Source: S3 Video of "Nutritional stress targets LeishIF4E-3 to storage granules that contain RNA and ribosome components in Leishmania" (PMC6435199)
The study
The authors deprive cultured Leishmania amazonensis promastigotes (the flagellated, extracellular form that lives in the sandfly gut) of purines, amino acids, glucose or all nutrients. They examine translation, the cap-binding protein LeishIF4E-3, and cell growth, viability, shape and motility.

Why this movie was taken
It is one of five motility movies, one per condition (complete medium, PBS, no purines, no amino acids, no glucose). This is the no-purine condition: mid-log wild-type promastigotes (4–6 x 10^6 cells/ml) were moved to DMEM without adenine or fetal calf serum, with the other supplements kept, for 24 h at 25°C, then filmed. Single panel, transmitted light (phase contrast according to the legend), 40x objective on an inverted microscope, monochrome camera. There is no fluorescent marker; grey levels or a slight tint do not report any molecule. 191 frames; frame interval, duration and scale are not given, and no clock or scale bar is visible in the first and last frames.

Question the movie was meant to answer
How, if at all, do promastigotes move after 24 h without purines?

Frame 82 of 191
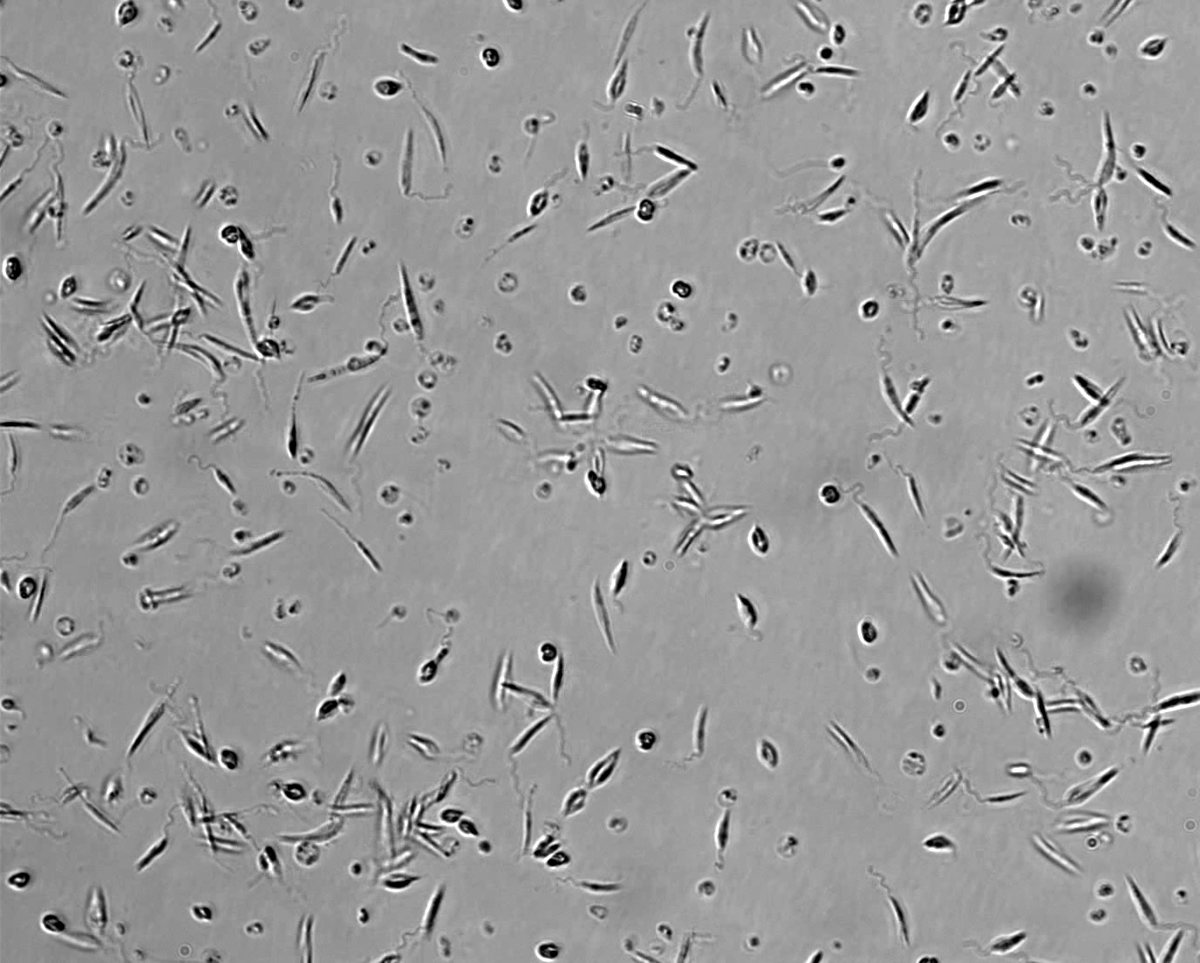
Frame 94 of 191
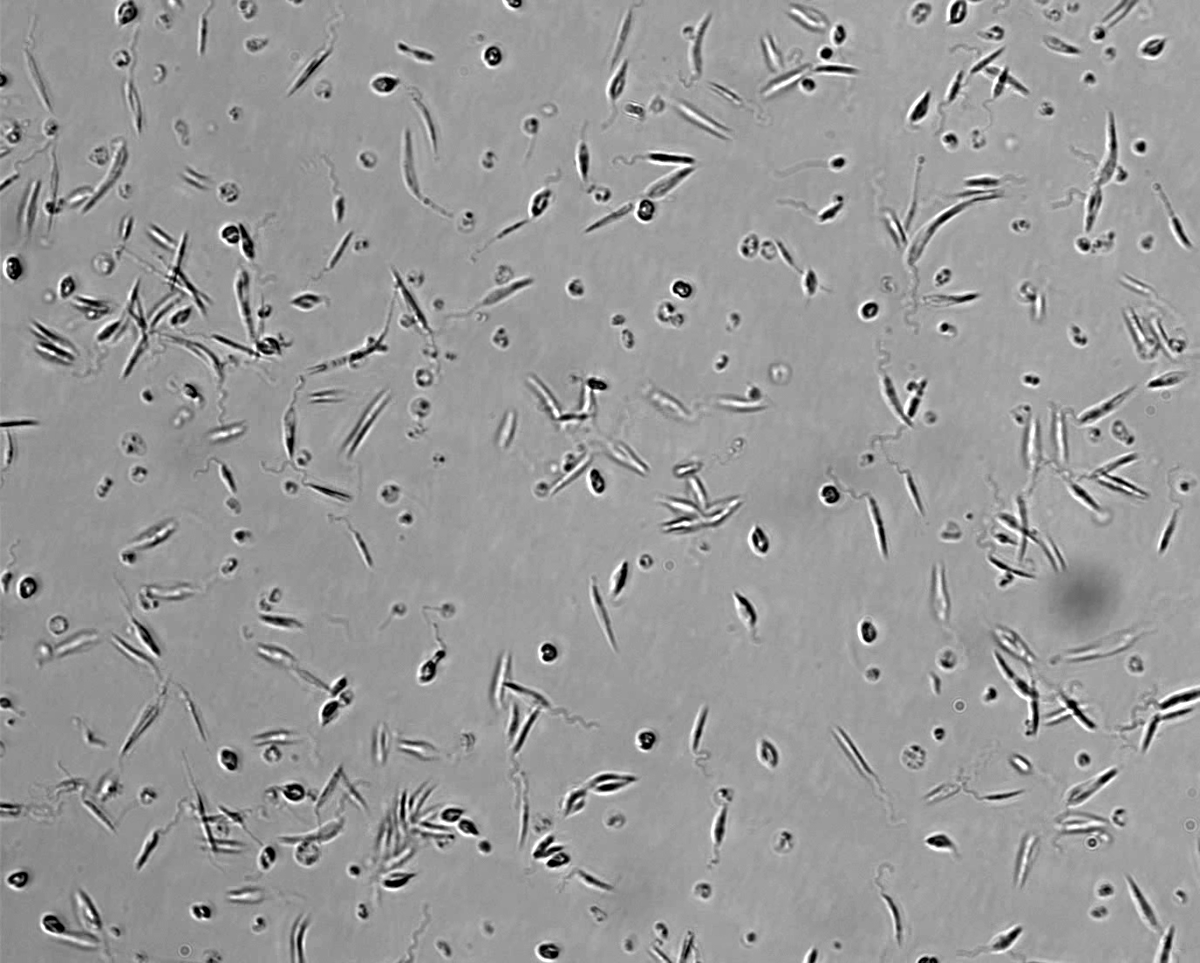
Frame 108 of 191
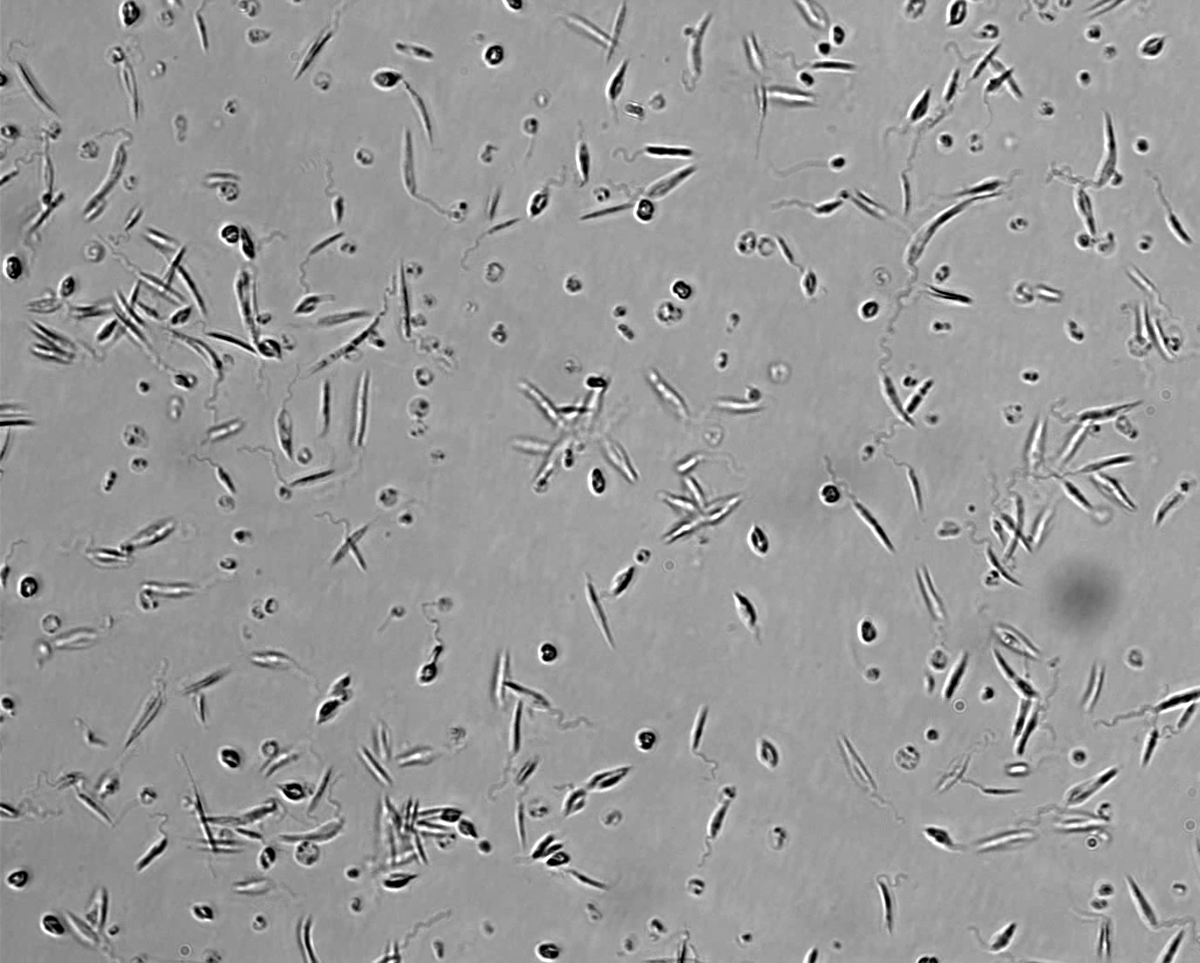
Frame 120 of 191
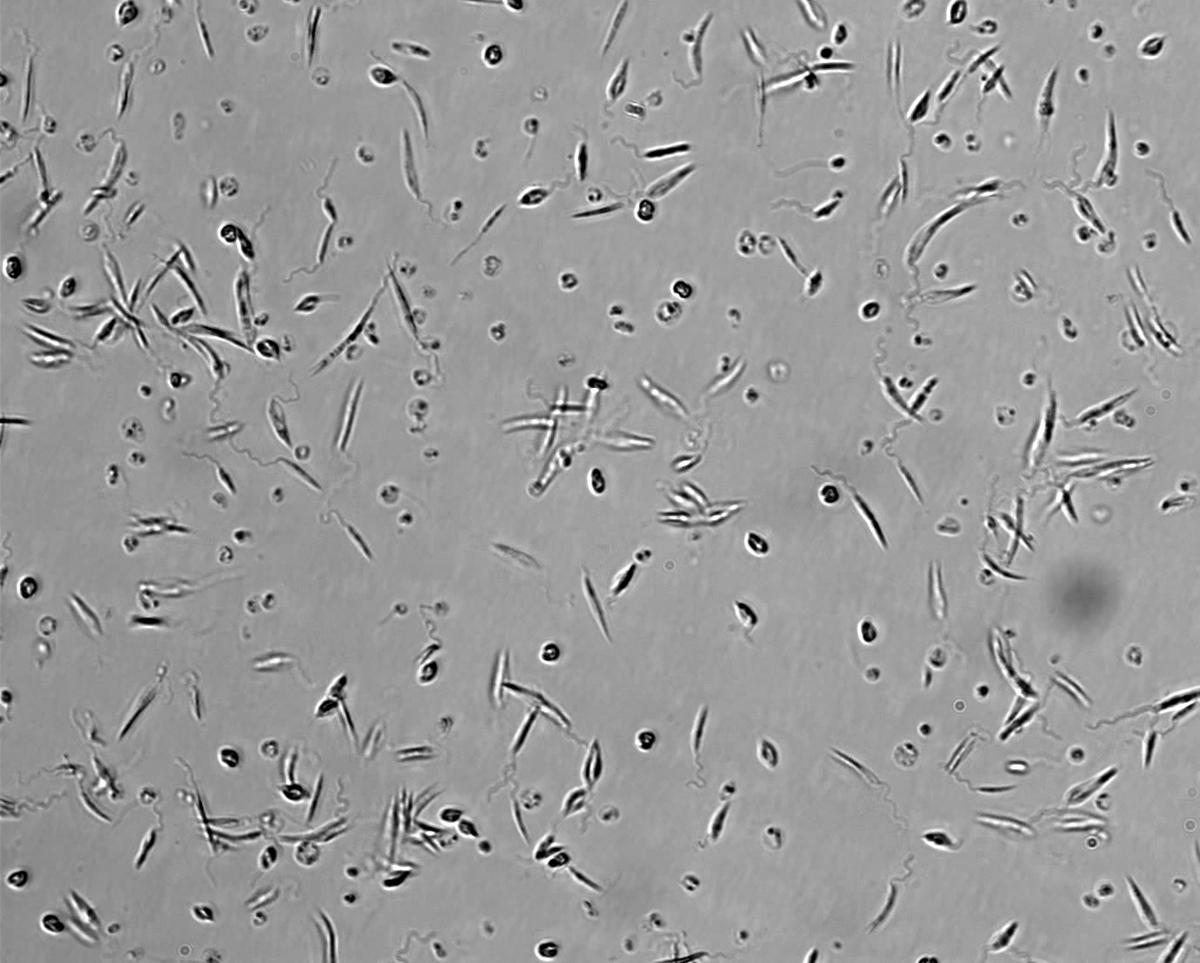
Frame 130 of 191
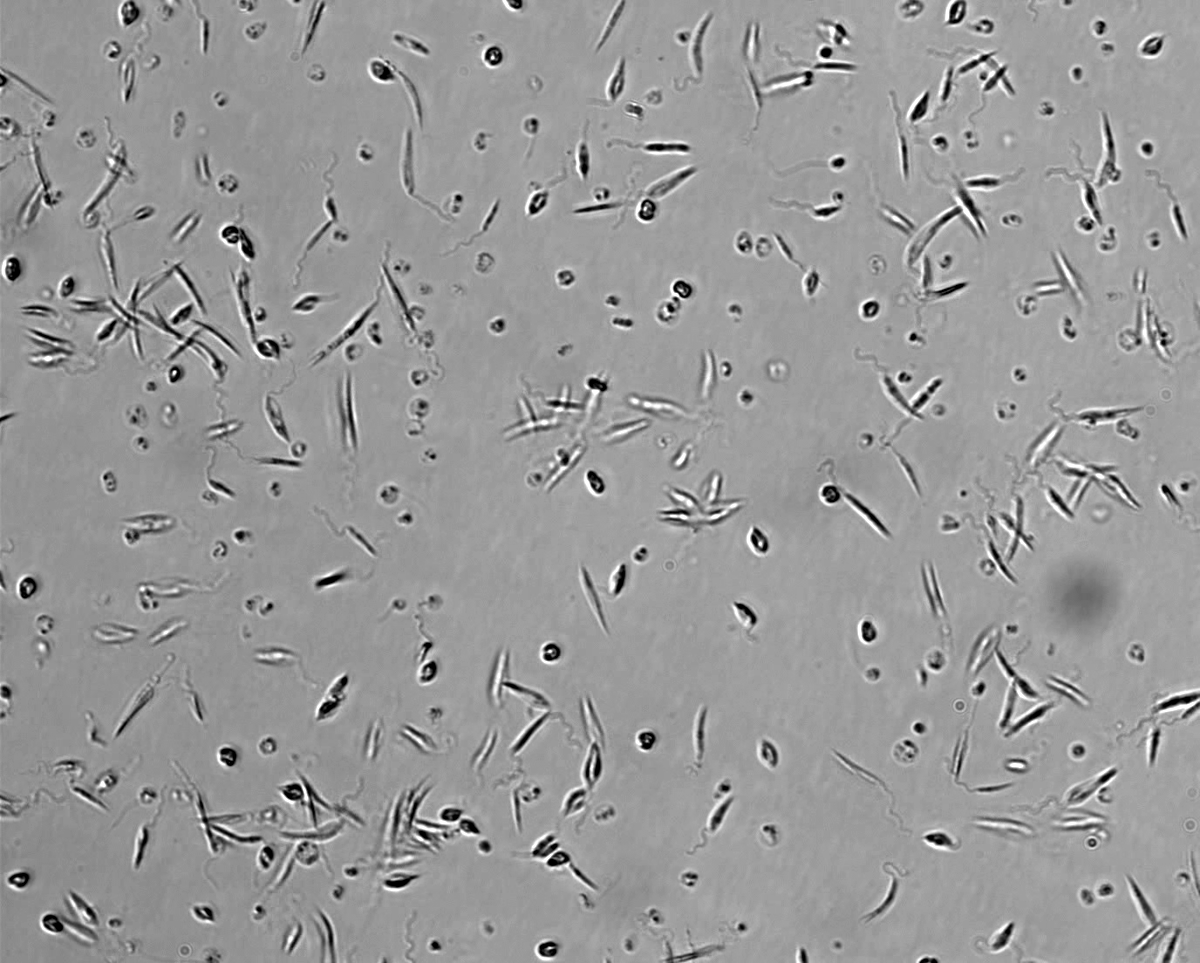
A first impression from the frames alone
Two long cells form a lasting V that looks head-to-tail, not rosette-like. Early on the two cells are separate and differently oriented. From about frame 82 the end of the banded cell approaches the upright cell, they overlap near frame 104, and from about 115 to the end they share an apex as an inverted V. In later frames a flagellum rises from the apex while the upright cell's own wavy flagellum leaves from its far, lower end. The contact therefore seems to join the flagellar end of one cell to the posterior end of the other. Classical Leishmania rosettes join cells by flagellar ends facing inward, so a durable anterior-to-posterior contact would be a different adhesion. It is also a directly visible formation event, whereas the fan was already assembled at the start.

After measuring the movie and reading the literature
Two long Leishmania cells meet, part, meet again
In one filmed pair, two long starved parasites come together head to tail and form a V, but the V opens twice before the film ends, so a lasting attachment is not shown and whether they stick briefly was not tested.

The tests that would prove adhesion were not passed. Continuous contact failed. Mechanical coupling could not be decided, because the correlation test also scored low in a control pair. Depth and labelled poles cannot be read from this film. Everything below concerns one pair in one movie.

After a day without purines, Leishmania promastigotes are long and slender, and many stay near one place while beating. The first reader picked two such cells and proposed that they join flagellar end to posterior end and stay joined, unlike rosettes, where flagellar ends face inward.

The orientation is right. The banded cell's flagellum rises from the end near its partner, and the upright cell's flagellum leaves from its opposite end.

The permanence is wrong. I tracked both bodies through all 191 frames. The facing ends approach slowly and are still 48 px apart at frame 115, when the cells were said already to share an apex; only the banded cell's flagellum reaches across. The bodies meet at about 151-158, separate at 160-167 and over most of 171-185, by up to 31 and 39 px, and close again at 187-191. Widely spaced stills happened to catch closed moments. A flagella-inward pair in the glucose movie kept a median gap of 6 px and never exceeded 18; the same measure here gives 22 px, with 64% of frames above 20. A stricter test, whether the two dark bodies merge, finds at most 7 of 39 late frames here, against an unbroken run of about 57-60 frames in the control; it misses some contact visible by eye in both.

The ordinary account is that a slowly moving cell met the swinging tail of another, at about 75%. The upright cell swings before and after meeting, and the banded cell's flagellum is not drawn after the departing tip. One other pair in the field makes a V and parts. Some measurements go the other way. The banded cell is slow in the two windows that include closed phases, and both cells move alike at 165-177, although two debris bodies also drift like them. A weak, reversible touch therefore remains possible, at about 18%.

Other movies were sampled, not searched exhaustively. One amino-acid-starved cell keeps its flagellum-free end beside a neighbour in 16 of 16 sampled frames, but the group is crowded and preformed; it is a lead only.

The source passages and figures viewed discuss motility, shape, growth and translation, not contacts. The nearest paper opened describes flagellar adhesion to the fly valve. No new adhesion is demonstrated.

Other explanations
1. Weak, reversible flagellum-to-posterior contact (about 18%). For: flagellum lies against the upright tip in many frames from about 112 to 158, V re-closes, banded cell slows in the windows with closed phases, and similar motion at 165-177. Against: no visible tether when the tip is away, 160-167.
2. Durable anterior-to-posterior adhesion as claimed (about 3%). For: polarity. Against: two separations of 30-40 px.
3. Overlap at different depths without touch: compatible with the best explanation and not excluded. Both cells look similarly in focus at 153-158 and 187-191, but one plane cannot decide.
4. Classical rosette or late division pair (about 1%). Against: opposite polarity; cells start about 150 px apart.
5. Stage drift or splicing: excluded by <=0.6 px drift and continuous frame differences.

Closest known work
Nearest opened: PMC10195081, flagellum-mediated haptomonad adhesion to the sand fly valve; same adhesive organelle, but to a surface and not to a neighbour's posterior. What is left as new: nothing demonstrated; only the untested idea of a brief flagellum-to-posterior touch. 
PMC6435199 (opened): same movie; motility and shape, not contacts. 
PMC3937319 (opened): purine starvation elongates L. donovani; no pairing in the passages read. 
PMC8794473, PMC8827483 (opened): stress-promoted or axenic hybridization; no head-to-tail pairs in the passages read. 
PMC9024700 (opened): flagellum review; nothing on cell pairs in the passages read. 
PMC7595685 (abstract only): asymmetric beat rotates the cell, a possible ordinary cause of swinging. 
Rosettes with flagellar ends inward are established knowledge; no open paper found here was used to verify it.

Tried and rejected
Tip displacement correlation as an adhesion test: 0.20/0.11 (145-160) and 0.10/-0.25 (160-191) here, but only 0.05/0.22 in the control, so uninformative. Dark-region connectivity: agrees that contact is not continuous but is over-strict in both the pair and the control. A fan in the same movie as control: tracker swapped cells, not used. Shared late drift as coupling: not specific; debris tracks C and D slipped and are not used. S1 chain as a head-to-tail match: the flagellum reaches the neighbour's flagellar end. My earlier statement that the banded cell's speed is almost unchanged on contact is withdrawn.

